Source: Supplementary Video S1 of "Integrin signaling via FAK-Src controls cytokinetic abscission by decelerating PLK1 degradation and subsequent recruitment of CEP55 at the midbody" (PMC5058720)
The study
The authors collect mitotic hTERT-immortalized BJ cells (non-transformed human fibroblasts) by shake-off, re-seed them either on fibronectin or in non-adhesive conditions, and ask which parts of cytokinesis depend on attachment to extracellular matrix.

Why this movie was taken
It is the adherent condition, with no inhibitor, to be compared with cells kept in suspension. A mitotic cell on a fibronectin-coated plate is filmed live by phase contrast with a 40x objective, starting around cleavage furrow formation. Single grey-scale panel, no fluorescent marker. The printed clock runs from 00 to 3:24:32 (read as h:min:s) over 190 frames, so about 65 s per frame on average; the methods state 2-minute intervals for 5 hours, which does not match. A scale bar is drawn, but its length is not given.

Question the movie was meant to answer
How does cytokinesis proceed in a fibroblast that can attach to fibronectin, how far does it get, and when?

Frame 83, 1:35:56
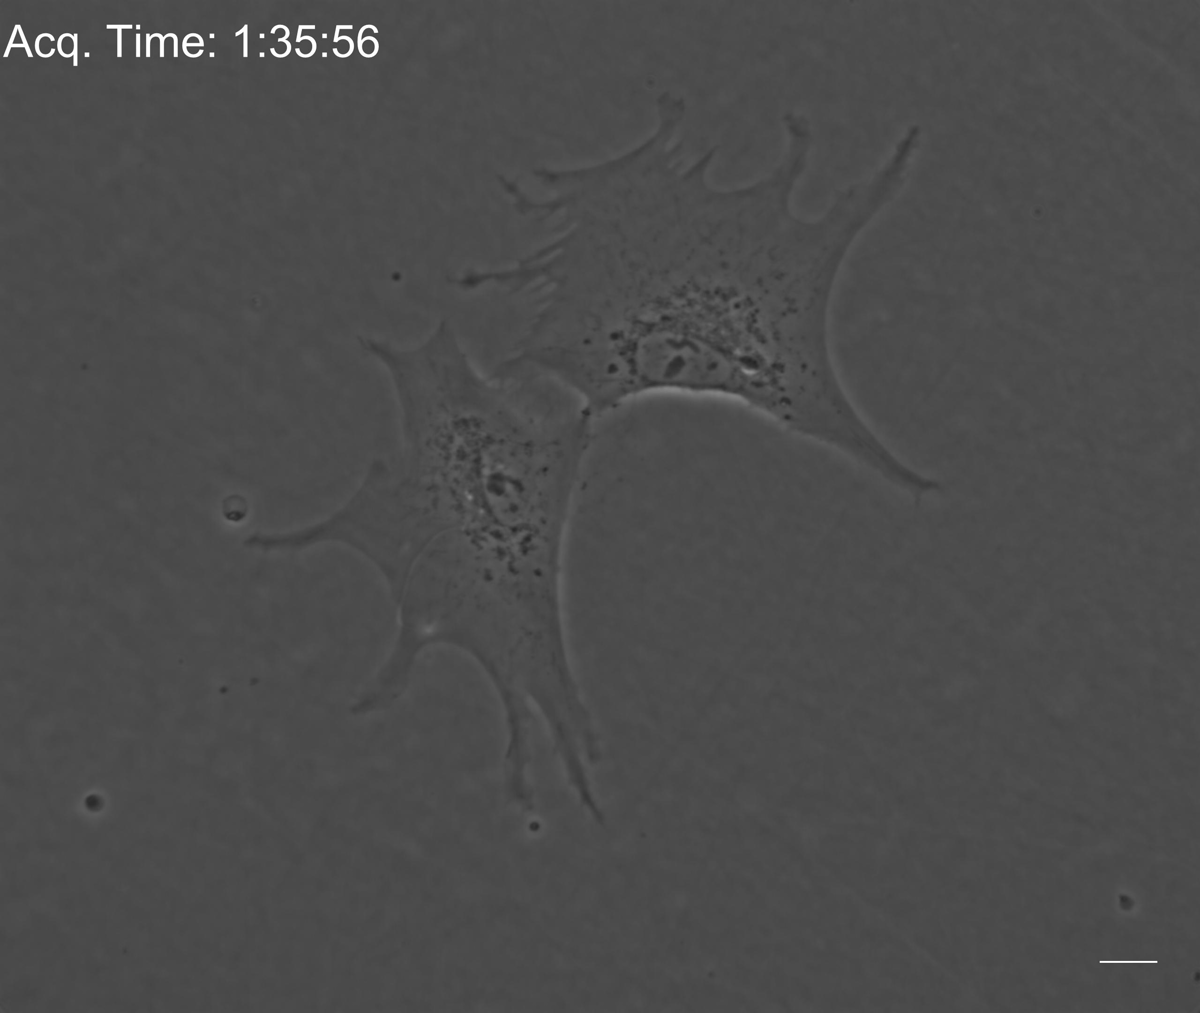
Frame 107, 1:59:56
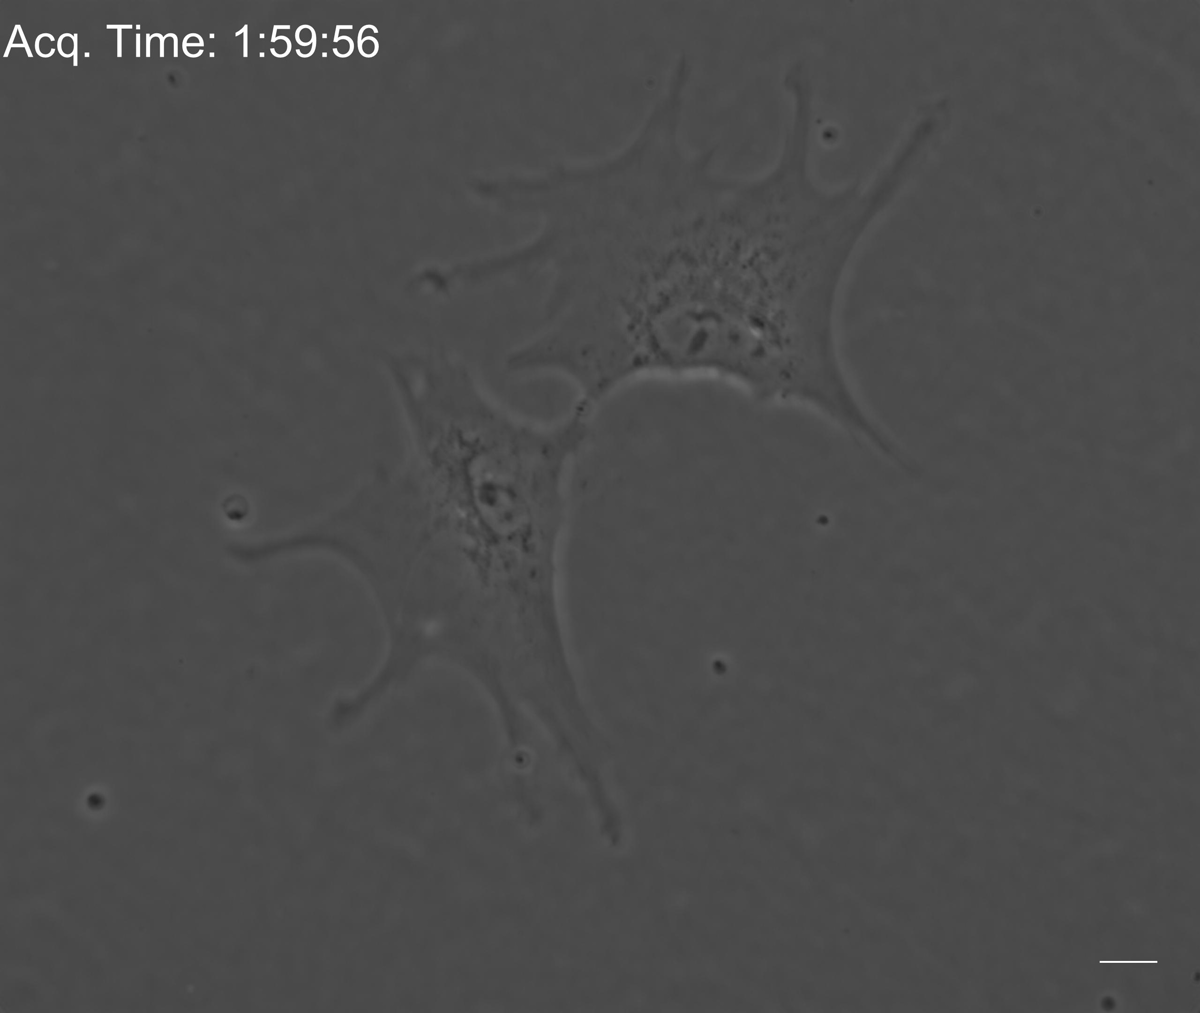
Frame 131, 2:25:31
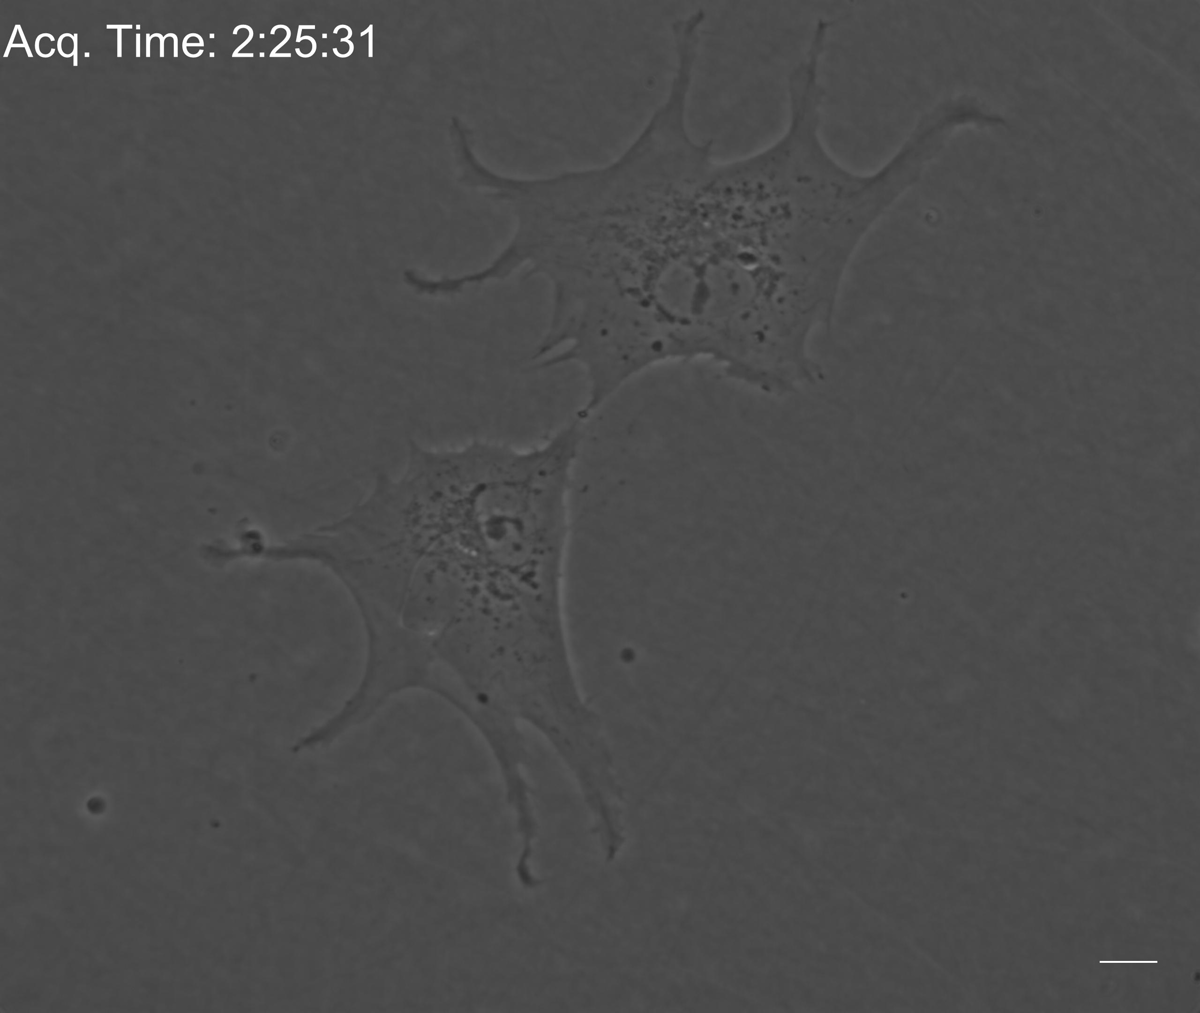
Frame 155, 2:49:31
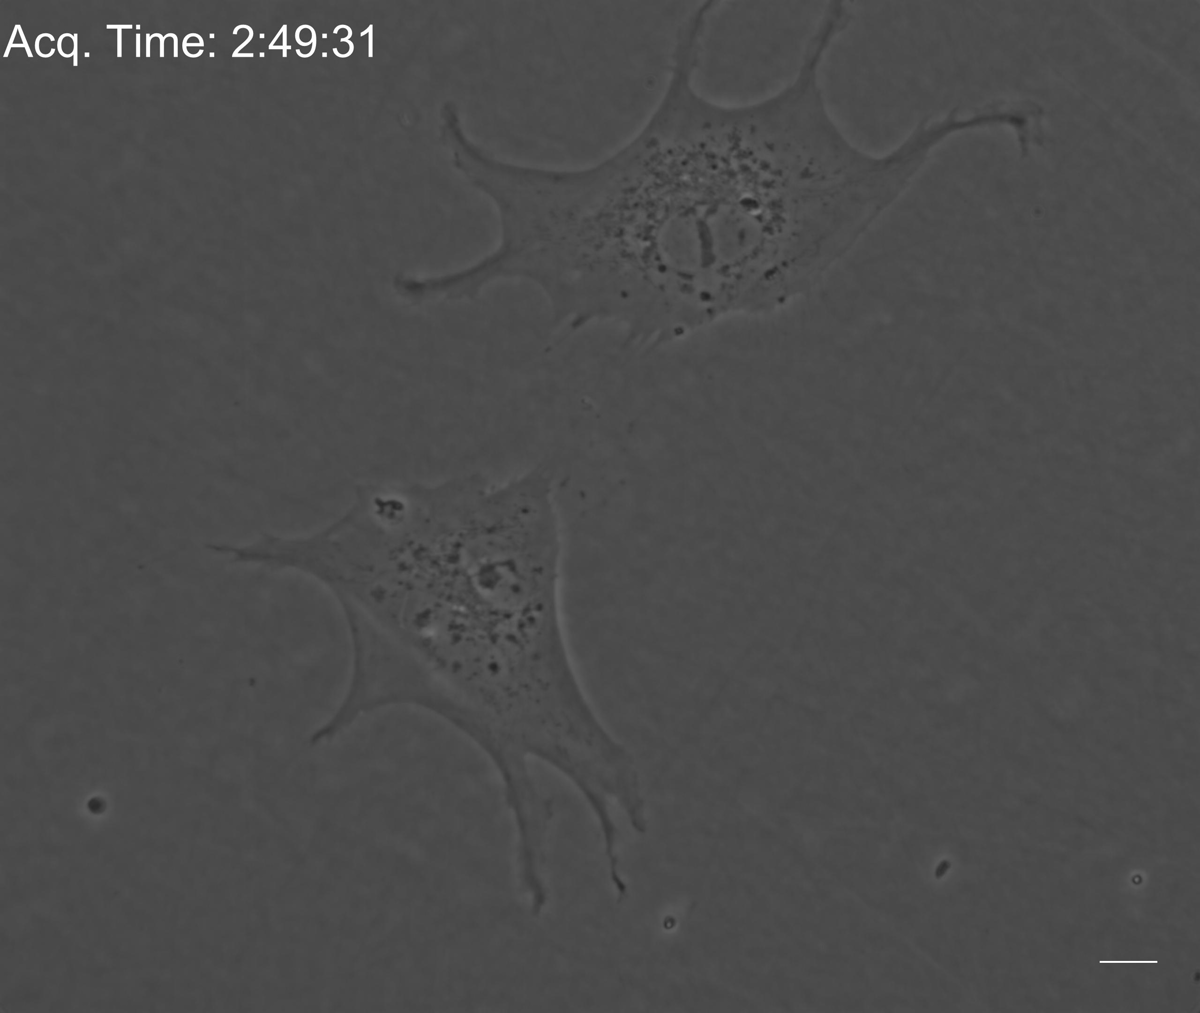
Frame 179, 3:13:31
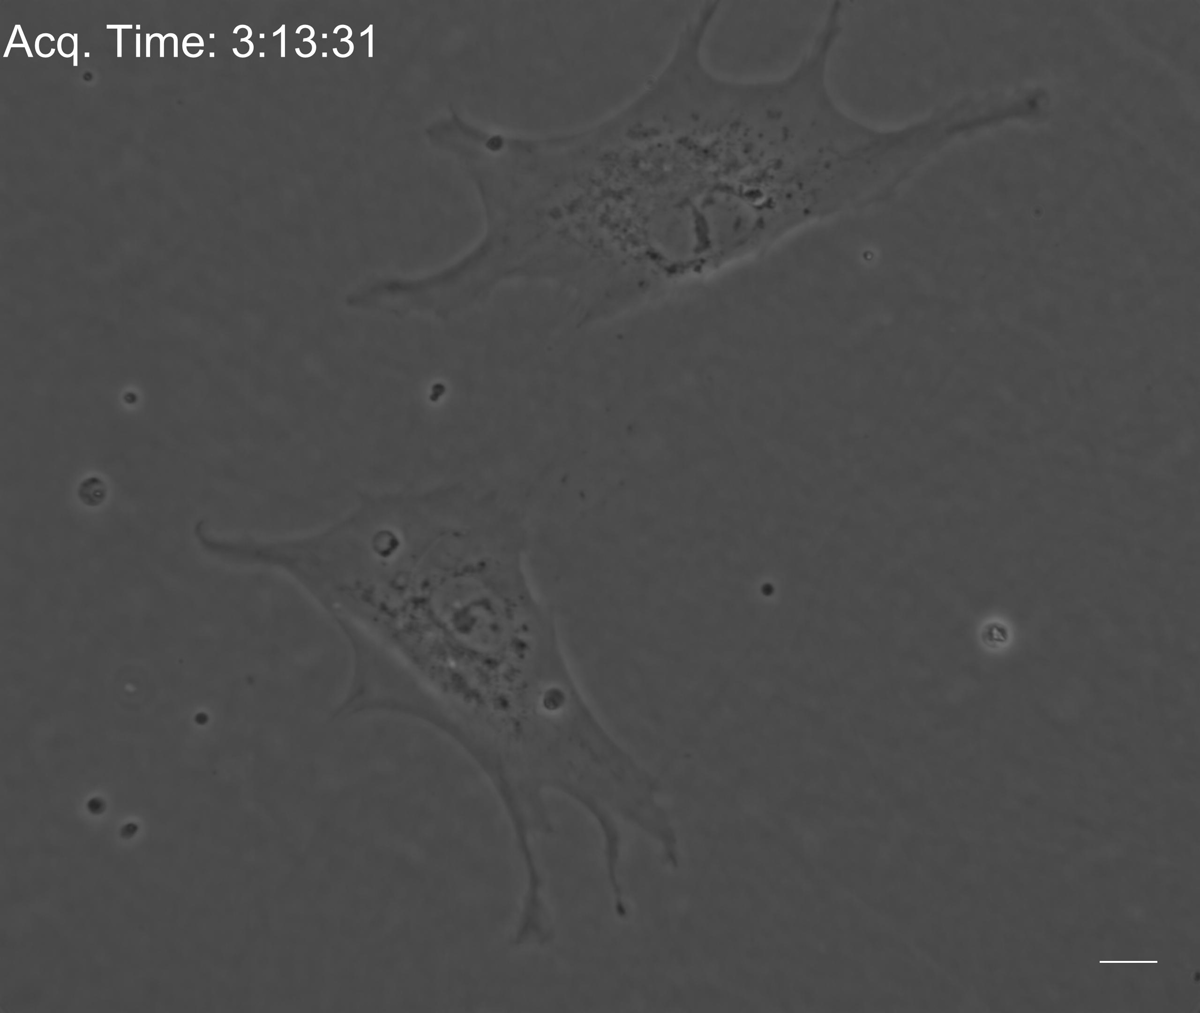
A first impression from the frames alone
The first daughter's arm captures a particle and carries it to the cell body, where it stays with the cell. Seen: a dark particle lands beside the arm tip by about 1:17:56 and stays in place for almost an hour. By 2:19:31 it lies on the arm. It then travels inward, slowly until about 2:30 and fastest at about 2:35-2:46, covering roughly 2.5 scale bars while the arm itself remains extended. It stops at the edge of the cell body by about 2:49 and shifts slowly with the cell until the end, with a ring-like outline. A separate dust spot on the substrate stays fixed, so this is not stage drift. Established: fibroblasts carry surface-bound particles rearward by actin retrograde flow and can engulf them. Inference: the transport reports rearward cortical flow in the arm, or pulling by a local retraction. It overlaps the period in which the bridge is lost, so it gives a chance readout of traction machinery at that time. The notes do not mention it.

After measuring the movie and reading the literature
Fibroblast arm picks up debris, moves it inward
A newly divided fibroblast touched a piece of settled debris with the tip of one arm and, over about half an hour, the debris moved along the arm to the cell body, a behaviour already known for fibroblasts and other cells.

What drives the movement is untested: there is no actin label, inhibitor or coated bead in these files. What is seen is one particle, on one arm, of one cell.

A daughter fibroblast, still joined to its sister, picks up round debris with the tip of an arm. The particle sinks from the medium, comes into focus at frame 63 beside the tip, and sits on the substrate for almost an hour (SD about 1 px). Capture comes later: the tip fans out beside it in frames 112-119, and at 120-122 it first moves.

It then travels 2.6 scale bars inward (frames 122-156), fastest in 141-147. The tip stays within 198-210 px apart from one outlier at 216, so the arm is not shortening, and dust rules out stage drift. It is followed in every frame. The observation stands.

Its dark crescent keeps its direction while parked, tumbles in transport (median 38 degrees per frame against 8), then locks on the lamella. Tumbling suggests carriage on the outside. The locking could mean firm binding or engulfment; the bright halo does not fall, so uptake is not shown.

The interpretation is partly supported. If the bar is 10 um, the fast phase (44 nm/s) resembles beads on 3T3 lamellipodia and flow on protrusions. Against it, the speed varies about eightfold, the slow phases lie below those values, and there is a backward step at 148-151. A floating cluster moves left and up in 141-147 while the particle moves right, which argues against medium flow, though the cluster may be higher up. The link to bridge loss fails: capture precedes it and the fast phase follows it by 4-9 min.

S3 (FAK inhibitor) gives a mixed repeat. One parked particle moves 11 um in 20 min once a lamellipodium reaches it, while an untouched one stays put. But of three settled particles tracked through contact, only that one was carried inward; one was dragged along a cell edge and one moved about 7 um in 220 min. Across S1 and S3 that is 2 of 4. Contact is not sufficient. S2 has no spread cell.

The paper does not mention it, and its figures crop to the bridge or show fixed cells. Rearward transport on fibroblasts and dragging of dead cells by astrocyte processes are in print. Only the timing before bridge loss is left, in one cell. A real but ordinary event.

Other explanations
(1) Stage drift or whole-arm retraction: tested and excluded by dust and tip, under 2%. (2) Particle replacement: tested frame by frame, about 3%; its outline changes in frames 145-155, so an added ruffle or second fragment is not excluded. (3) Medium flow pushing a loosely tethered particle: the floaters move the other way in x, but they may be higher in the medium; the tumbling and the backward step allow a contribution; about 10% as the main driver. (4) Pulling by local retraction or a membrane web: the side spike merges with the arm as the particle passes; about 25% for the fast phase. (5) Engulfment by the end: orientation locks, but the halo does not fall; cannot tell, about 35%. (6) A readout of bridge loss: the bridge is lost at about frames 132-137, after capture (120-122) and 4-9 min before the fast phase (141-147); 1 event, under 5% for a causal link.

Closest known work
Nearest opened: PMC5299216 (passages): beads on 3T3 fibroblast lamellipodia move rearward at 46.6 +/- 23.3 nm/s, the speed of actin flow. Same: fibroblast, surface cargo, inward movement, similar fast speed. Differs: 1 um coated beads placed by optical trap on lamellipodia. PMC3312890 (passages): astrocyte processes adhere to dead cells and drag them to the cell body. Same sequence; different cell type. PMC2518865 (passages): virus particles move along filopodia and retraction fibres at about 2 um/min with actin flow. Same geometry; much smaller cargo. PMC5712531 (abstract only): fibroblasts have long been known as non-professional phagocytes. Left as new: only the setting, a daughter cell whose bridge is still uncut at the moment of capture.

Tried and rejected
First automatic centre locked onto the dark crescent, about 12 px low in frames 83-120; corrected with a ring fit. First dust spot too faint (contrast -2.6), replaced by one with contrast -26. Tip position before about frame 120 unreliable and not used. Ring-fit angle is noisy when the outline changes (145-155). Halo loss as a sign of engulfment: tested, not found. Floater tracking in a check: the cluster and the floater over the lower daughter follow the visible objects roughly; the floater near the bridge was lost at frame 139 and the one near the arm jumped onto the parked particle at frame 129, so neither is used. My earlier statement that floaters crossing both daughters show contact without capture is withdrawn: their height above the cell is unknown. Replaced by S3 counter-cases that are settled and in contact: the bright particle moves only about 36 px (7 um) in frames 40-150, and the dark one travels about 190 px along the cell edge in step with the moving body, not inward onto the lamella.

